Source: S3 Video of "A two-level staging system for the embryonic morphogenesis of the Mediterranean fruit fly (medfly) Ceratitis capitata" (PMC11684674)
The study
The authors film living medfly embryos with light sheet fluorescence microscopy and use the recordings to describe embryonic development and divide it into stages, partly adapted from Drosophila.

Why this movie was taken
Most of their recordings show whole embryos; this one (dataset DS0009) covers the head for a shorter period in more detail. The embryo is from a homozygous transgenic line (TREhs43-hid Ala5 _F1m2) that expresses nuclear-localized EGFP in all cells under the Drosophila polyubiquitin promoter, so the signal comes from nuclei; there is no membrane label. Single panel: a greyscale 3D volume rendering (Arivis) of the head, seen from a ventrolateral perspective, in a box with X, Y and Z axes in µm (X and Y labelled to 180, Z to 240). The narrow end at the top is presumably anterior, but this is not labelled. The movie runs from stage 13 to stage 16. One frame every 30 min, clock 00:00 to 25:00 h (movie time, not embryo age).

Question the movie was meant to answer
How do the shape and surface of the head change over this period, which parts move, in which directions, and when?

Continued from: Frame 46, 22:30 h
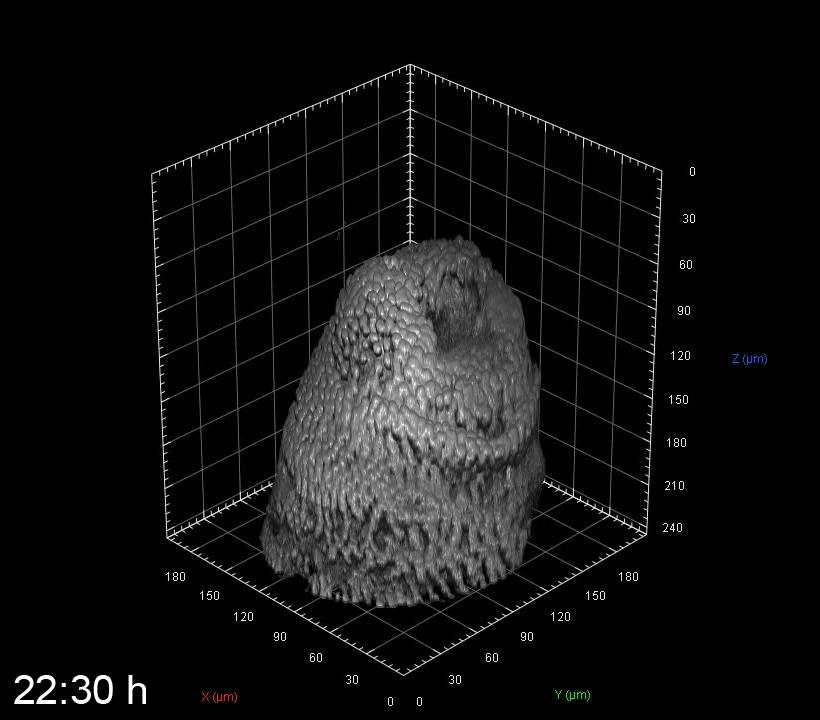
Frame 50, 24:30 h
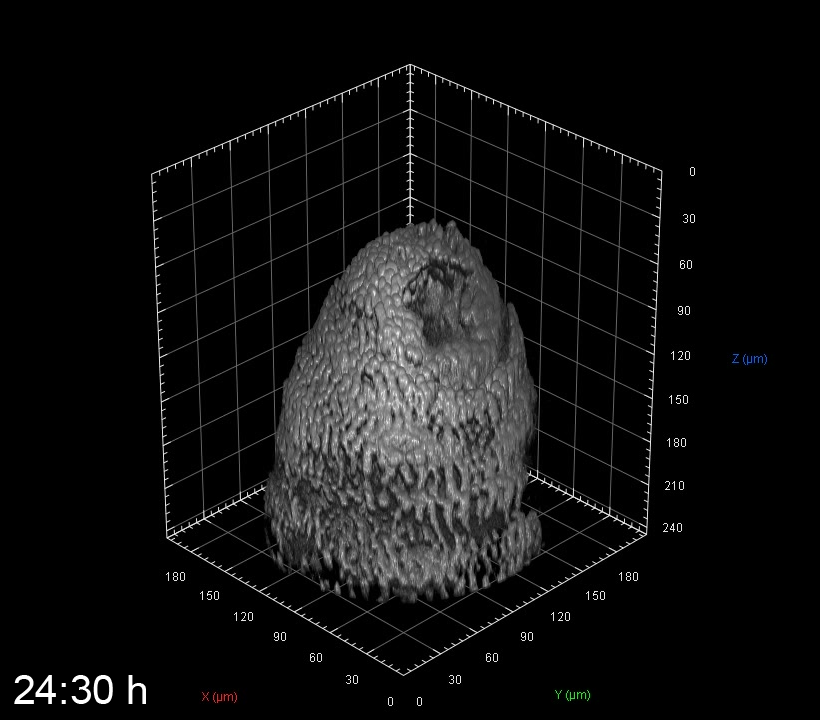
The thoracic epidermis is now closing over the ventral side of the mouth opening, while the dorsal hood extends more slowly. The transverse ridge keeps its shape until 23:30 but is already moving forward, by very roughly 20 µm; by 24:00 it advances about another 15-20 µm, loses its relief along the flank and becomes a lip close behind the ventral rim, free-standing at its far end. The rim itself barely moves, so the tissue between them shortens by roughly half, and its pits vanish. Overriding or drawing inward fits better than drift. The ridge was thus probably the front of an advancing fold, not just the fixed segmental boundary I suggested.

A finely nucleated midline patch farther back advances by very roughly 40 µm, much the same as the ridge, and slows only after 24:00, so ridge and patch probably belong to one forward-moving sheet. The tip gains only 10-15 µm. Under the tip, the inner-wall pit opens into a hollow beneath an overhanging edge, probably the dorsal fold.

The flank gaps largely close. A groove appears near the base from 24:00, perhaps a thoracic segment boundary, although weak posterior signal may exaggerate its depth.

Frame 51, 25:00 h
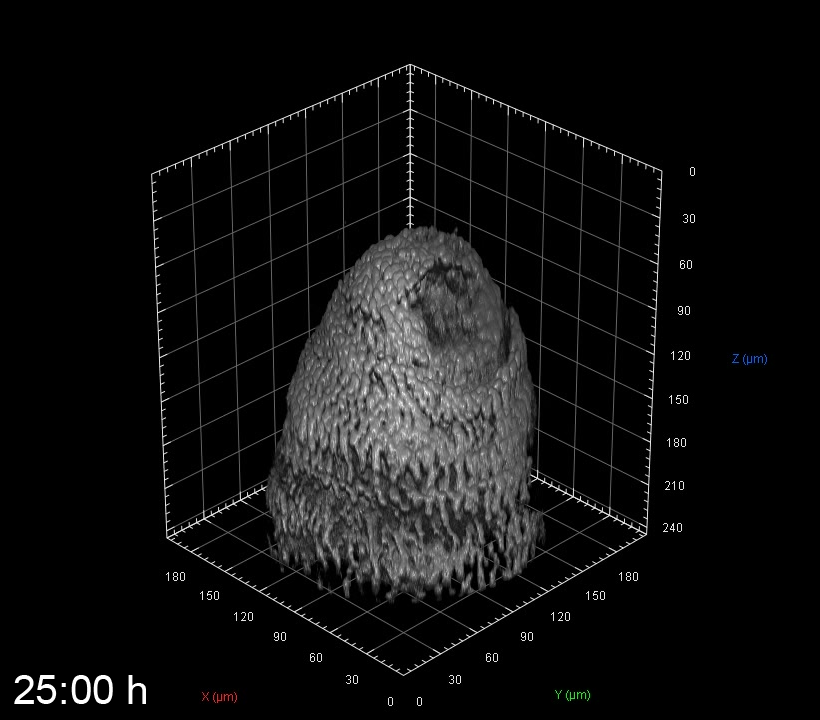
The head's outer form is settling by the end of the movie: involution slows at the tip while the ventral side finishes folding. The thoracic lip keeps its place, but the old ventral rim in front of it loses relief and now slopes as a recessed, smoother floor into the hollow. The lip, joined evenly to the flank epidermis, is thus becoming the effective lower edge of the opening, which fits tissue ahead of it being drawn inward, though weaker signal there could soften the rim.

The midline patch, after its earlier advance, barely moves, and the pits beside it shrink. The tip becomes rounder and perhaps 5 µm lower, too little to establish retraction. The overhang beneath it persists, so the mouth pocket remains open.

Near the base, longitudinal gaps separate elongated strands of nuclear signal around more of the circumference. Axial stretching of thoracic epidermis could do this, but weak posterior signal could too.

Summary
The medfly head begins as an epithelial dome and is remodelled by folding, relative sliding of its parts and inward movement, which in Drosophila also involve cell rearrangement and apoptosis. From 00:00 to 06:00 h, two folds separated an anterior lobe, probably clypeolabral, from a large flank lobe, probably procephalic, mainly as the flank shoulder sank. From about 06:00 h, mounds behind them, probably gnathal, moved forward. Between 11:30 and 15:00 h the flank shoulder sank back again while these mounds advanced. Between 14:00 and 15:00 h the anterior lobe turned on its base, the change that marks stage 14 in medfly (PMC9200851), and lobes came to stand on both sides of a midline floor. The anterior lobe then retreated as gnathal and probable labial tissue closed in, until 18:00 h. By 19:30 h it had dropped behind the advancing tissue, and the remaining lobes left the surface between 20:00 and 20:30 h. The epidermis behind became the rim of a hollow. From 20:30 to 22:00 h two shoulders, probably the two sides of the dorsal fold, joined; until about 24:00 h the hood extended and tapered the front. A probable thoracic lip closed in ventrally, and a mouth pocket remained open at 25:00 h.

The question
The movie answers this partly. It is clear on surface shape and timing: dome (00:00 h), separate lobes (07:30 h), lobes converging around the mouth (15:00 h), a rimmed hollow (21:00 h), and a tapered tip with a pocket beneath it (25:00 h). The two whole-embryo recordings show the same sequence: the clypeolabrum stands out, turns, shrinks between paired lobes and vanishes, leaving two shoulders that join. Directions are also clear where neighbours move oppositely: gnathal mounds go forward while the flank shoulder, and later the anterior lobe, go back. Roll makes sideways movements and closure distances less certain. The clypeolabrum is the most secure identity; the gnathal, labial and thoracic names rest on position and comparison with Drosophila. Surface nuclei cannot show where tissue goes once inside or distinguish sinking from overgrowth or cell loss.

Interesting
1. The anterior lobe drew back by about 20 µm until 09:00 h, had recovered half by 10:30 h and all of it by 14:00 h. Two whole-embryo recordings show only about 4 µm of retreat at comparable shapes, so tilt of this embryo is as likely as a contraction that relaxes. Confidence that it is a regular step is low. Test it with several embryos, a myosin reporter and laser cuts at the lobe's base.

2. Gaps between nuclei travelled forward by roughly 70-80 µm with probable thoracic epidermis from 18:30 to 21:00 h, and elongated strands surrounded the base by 25:00 h. Stretching under axial tension is possible. I am fairly confident the moving gaps belong to tissue, but less sure about the basal strands, where signal is weak. The hid transgene is an unlikely cause, because it is designed to be switched on by a separate tTA driver (PMC2662800), which the line's name does not include, and the imaged embryos hatched intact (PMC9200851). Membrane labelling and recoil after laser cuts would test stretching; a death reporter would test normal cell loss.

3. The ventral rim hardly moved while a probable thoracic fold advanced by about 35 µm and became the lower edge of the opening (22:30–24:30 h). The final mouth margin may thus arise from tissue behind the first rim. Confidence is moderate; photoconverted patches tracked in optical sections could test it.

